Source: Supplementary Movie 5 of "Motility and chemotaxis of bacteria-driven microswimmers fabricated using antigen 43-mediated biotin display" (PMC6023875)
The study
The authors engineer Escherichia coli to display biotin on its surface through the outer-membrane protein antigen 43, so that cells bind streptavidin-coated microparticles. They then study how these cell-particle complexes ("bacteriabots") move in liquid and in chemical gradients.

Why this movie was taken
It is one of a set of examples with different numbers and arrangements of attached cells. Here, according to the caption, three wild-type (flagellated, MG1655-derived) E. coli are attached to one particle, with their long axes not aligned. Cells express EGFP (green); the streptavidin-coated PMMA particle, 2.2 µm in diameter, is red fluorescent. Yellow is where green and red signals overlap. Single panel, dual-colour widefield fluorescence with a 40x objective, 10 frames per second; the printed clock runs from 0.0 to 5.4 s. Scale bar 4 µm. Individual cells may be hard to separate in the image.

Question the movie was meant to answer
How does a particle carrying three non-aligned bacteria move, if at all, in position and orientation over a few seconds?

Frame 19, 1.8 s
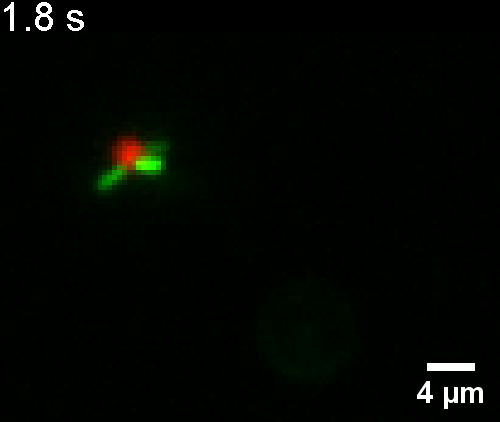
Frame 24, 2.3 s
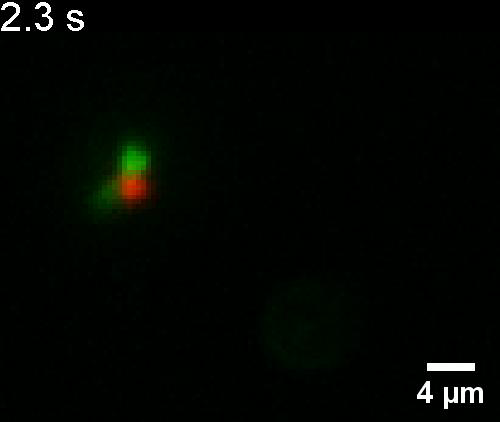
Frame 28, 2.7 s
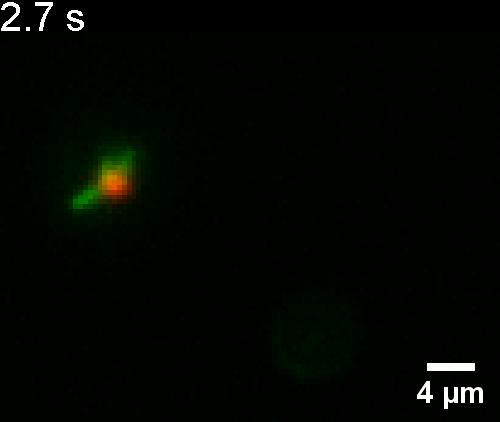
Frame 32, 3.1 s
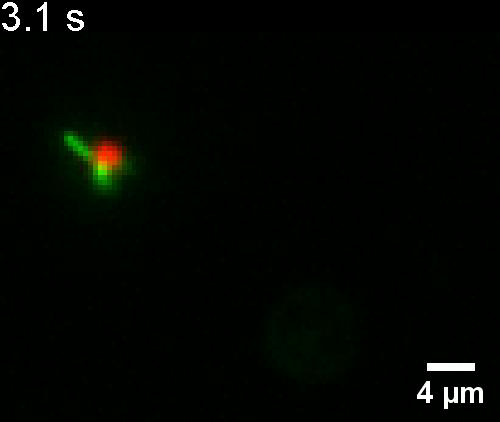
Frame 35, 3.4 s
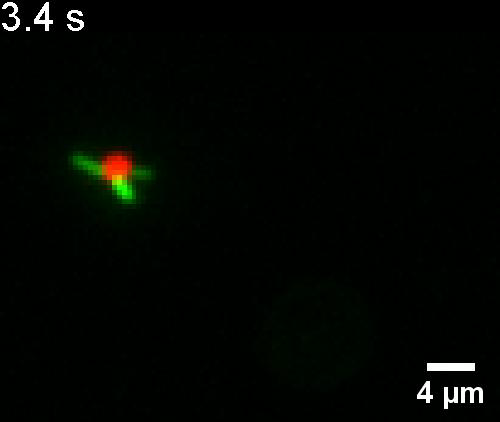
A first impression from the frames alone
Turn sense and travel direction appear coupled as two modes: clockwise while backing away from the bright cell, counterclockwise while backing away from the long cell. Seen: clockwise turns at 1.5-1.8, 2.9-3.3, 3.8-4.0, 4.7-4.9 and 5.2-5.4 s go with particle travel having a component away from the bright cell's free end. Counterclockwise turns at 3.3-3.4, 3.7-3.8 and 5.0-5.2 s go with travel having a component away from the long cell. By eye, neither rod axis passes through the particle centre. In projection each misses by very roughly 0.5 to under 1 µm, on the side that would give opposite torques if both cells push inward. Inference: the unexplained opposite turns from one pose could come from a change in which of two antagonistic cells dominates (a tumble, pause or weaker bundle), with no surface contact needed. The body would act like a two-motor steering device whose turn sense reports which cell is driving. Weak points: 3.4-3.5 s does not fit (counterclockwise, but the particle moves partly toward the long cell). The upward-sweeping pivot before 4.5 s could be mostly rotation about a hydrodynamic centre lying off the particle. The correlation was found after the fact in a few segments.

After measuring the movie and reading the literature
Bead with three bacteria turns both ways
A bead carrying three bacteria keeps switching its turning direction, and its sideways shift is linked to the turn, but the proposed rule that one cell drives clockwise and another counterclockwise fits only 13 of 21 turning steps and runs the opposite way in the one comparable movie.

The complex is a 2.2 um bead with three E. coli fixed to it. The claim needs opposite lever arms, both halves of the turn-travel rule, survival after removing pivoting, and a repeat. The second half and the repeat came out against it; which flagella act cannot be tested here.

The geometry holds. The bright cell's axis misses the bead centre by 0.60 um and the long cell's by 0.80 um on the side giving opposite torque, with the expected sign in 29 of 30 fitted frames each. A colour-channel shift does not explain it.

Both turn senses occur: 13 clockwise and 8 counterclockwise steps. Yaw explains 30-34% of body-frame displacement. Clockwise steps go away from the bright cell in 10 of 13 (r=-0.48, p about 0.009; circular-shift p=0.04), weakening without one large step (p=0.06). Counterclockwise steps go away from the long cell in only 3 of 8 (r=0.01). Overall the rule fits 13 of 21 steps. The listed segments were favourable ones: frames 37-38 turn clockwise yet move 1.09 um toward the bright cell.

A bead that turns about a point off its centre sways with turn sense even without steering. A rough blob model shows that such pivoting can supply the perpendicular sway if passive flagella add drag, but not the part along the bright axis. Removing it leaves the bright relation (p 0.001-0.010 with all steps). The long-cell relation appears only when flagellar drag is assumed, and loses significance without step 34-35. So some thrust near the bright axis is likely; a long-cell mode is not shown.

Single cells here mostly pull their bead (text; Movie 1, mean cosine +0.78). Pulling reverses torque and travel together, and because the two cells point almost opposite ways 'bright pulls' looks like 'long pushes'. The swapped rule does no better (11 of 21).

Movie 4, with two non-aligned cells, also has opposite median lever arms and turns both ways, but travel tends opposite to the rule (14 of 19 and 14 of 21 steps, r about 0.25, not significant) while showing pivot-like sway (p=0.02). Cells were labelled by handedness there.

The paper blames misaligned forces and uncoordinated switching; Fig. 2D-IV plots this track without orientation. The nearest paper opened, PMC5604384, already sums forces and torques of independently running and tumbling attached bacteria. What is left is a measured geometry and a half-fulfilled correlation in one complex, found after the fact.

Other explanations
1) Two antagonistic motors, bright versus long (as proposed). For: opposite arms; 10 of 13 clockwise steps. Against: 3 of 8 counterclockwise steps; 13 of 21 overall; Movie 4 runs the opposite way. The long-cell half turns positive (r 0.42-0.45, p 0.015-0.026, all steps) only if long passive flagella are assumed, otherwise 0.16-0.22, n.s.; and it drops to 0.28-0.30, n.s., without step 34-35. About 10%.
2) Same, but cells PULL. Movie 1: particle moves toward the cell side in most steps, mean cosine +0.78, as the paper says. Pulling reverses torque and travel together, so v/yaw is unchanged per cell, and 'bright pulls' resembles 'long pushes' because the axes lie 209-217 deg apart. Against: the swapped rule fits only 11 of 21 or 12 of 23 steps. About 5%.
3) One cell (bright) alone varying or reversing. For: bright relation, which holds whether it pushes or pulls. Against: slope direction off by about 55 deg unless a pivot is subtracted. About 10%, overlaps best explanation.
4) Purely passive pivot with rotational diffusion. For: Movie 4 sway. Against: along-bright component. About 5-10%.
5) Surface contact or tilt projected as yaw: defocus in frames 20-30 and 39-42 shows tilt; untested in 2D.
6) Colour-channel or frame artefact: rejected (beam-splitter imaging; offset fit; no repeats).

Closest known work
PMC5604384 (opened in passages) is nearest: beads with 1-3 attached bacteria tracked in 3D (87 trajectories) and modelled as a rigid sphere with summed run/tumble-dependent forces and torques; abrupt reorientations ascribed to changes in exerted force and torque. Same: independent motors on one rigid body reorient it. Differs: sphere drag, so no off-centre pivot; trajectories, not cell axes. Left as new: measured opposite lever arms of two named cells on one complex, and a yaw-linked sway.
PMC6023875 (source, opened): misaligned forces and uncoordinated switching stated in words, not measured.
PMC10004597 (abstract only): attachment geometry and flagellum-driven cargo. Edwards et al., cited in PMC5604384, not opened.

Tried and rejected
Registration offset as cause of lever arms (rejected). Repeated frames (none). Reader's segments alone (reproduce, but selected). Passive pivot alone (misses the along-bright part). Two-thrust decomposition: estimates correlate 0.53-0.81 because the axes are nearly opposed, so uninformative. Pull-swapped rule (11 of 21). Yaw persistence as cause of the correlation (lag-1 0.06; circular-shift p 0.04). Cell-by-cell rule in Movie 4 (opposite sign). Movie 2 automatic push/pull measure averaged -0.22, but it has a cell on each side and large jumps in the particle track, so it was not used.

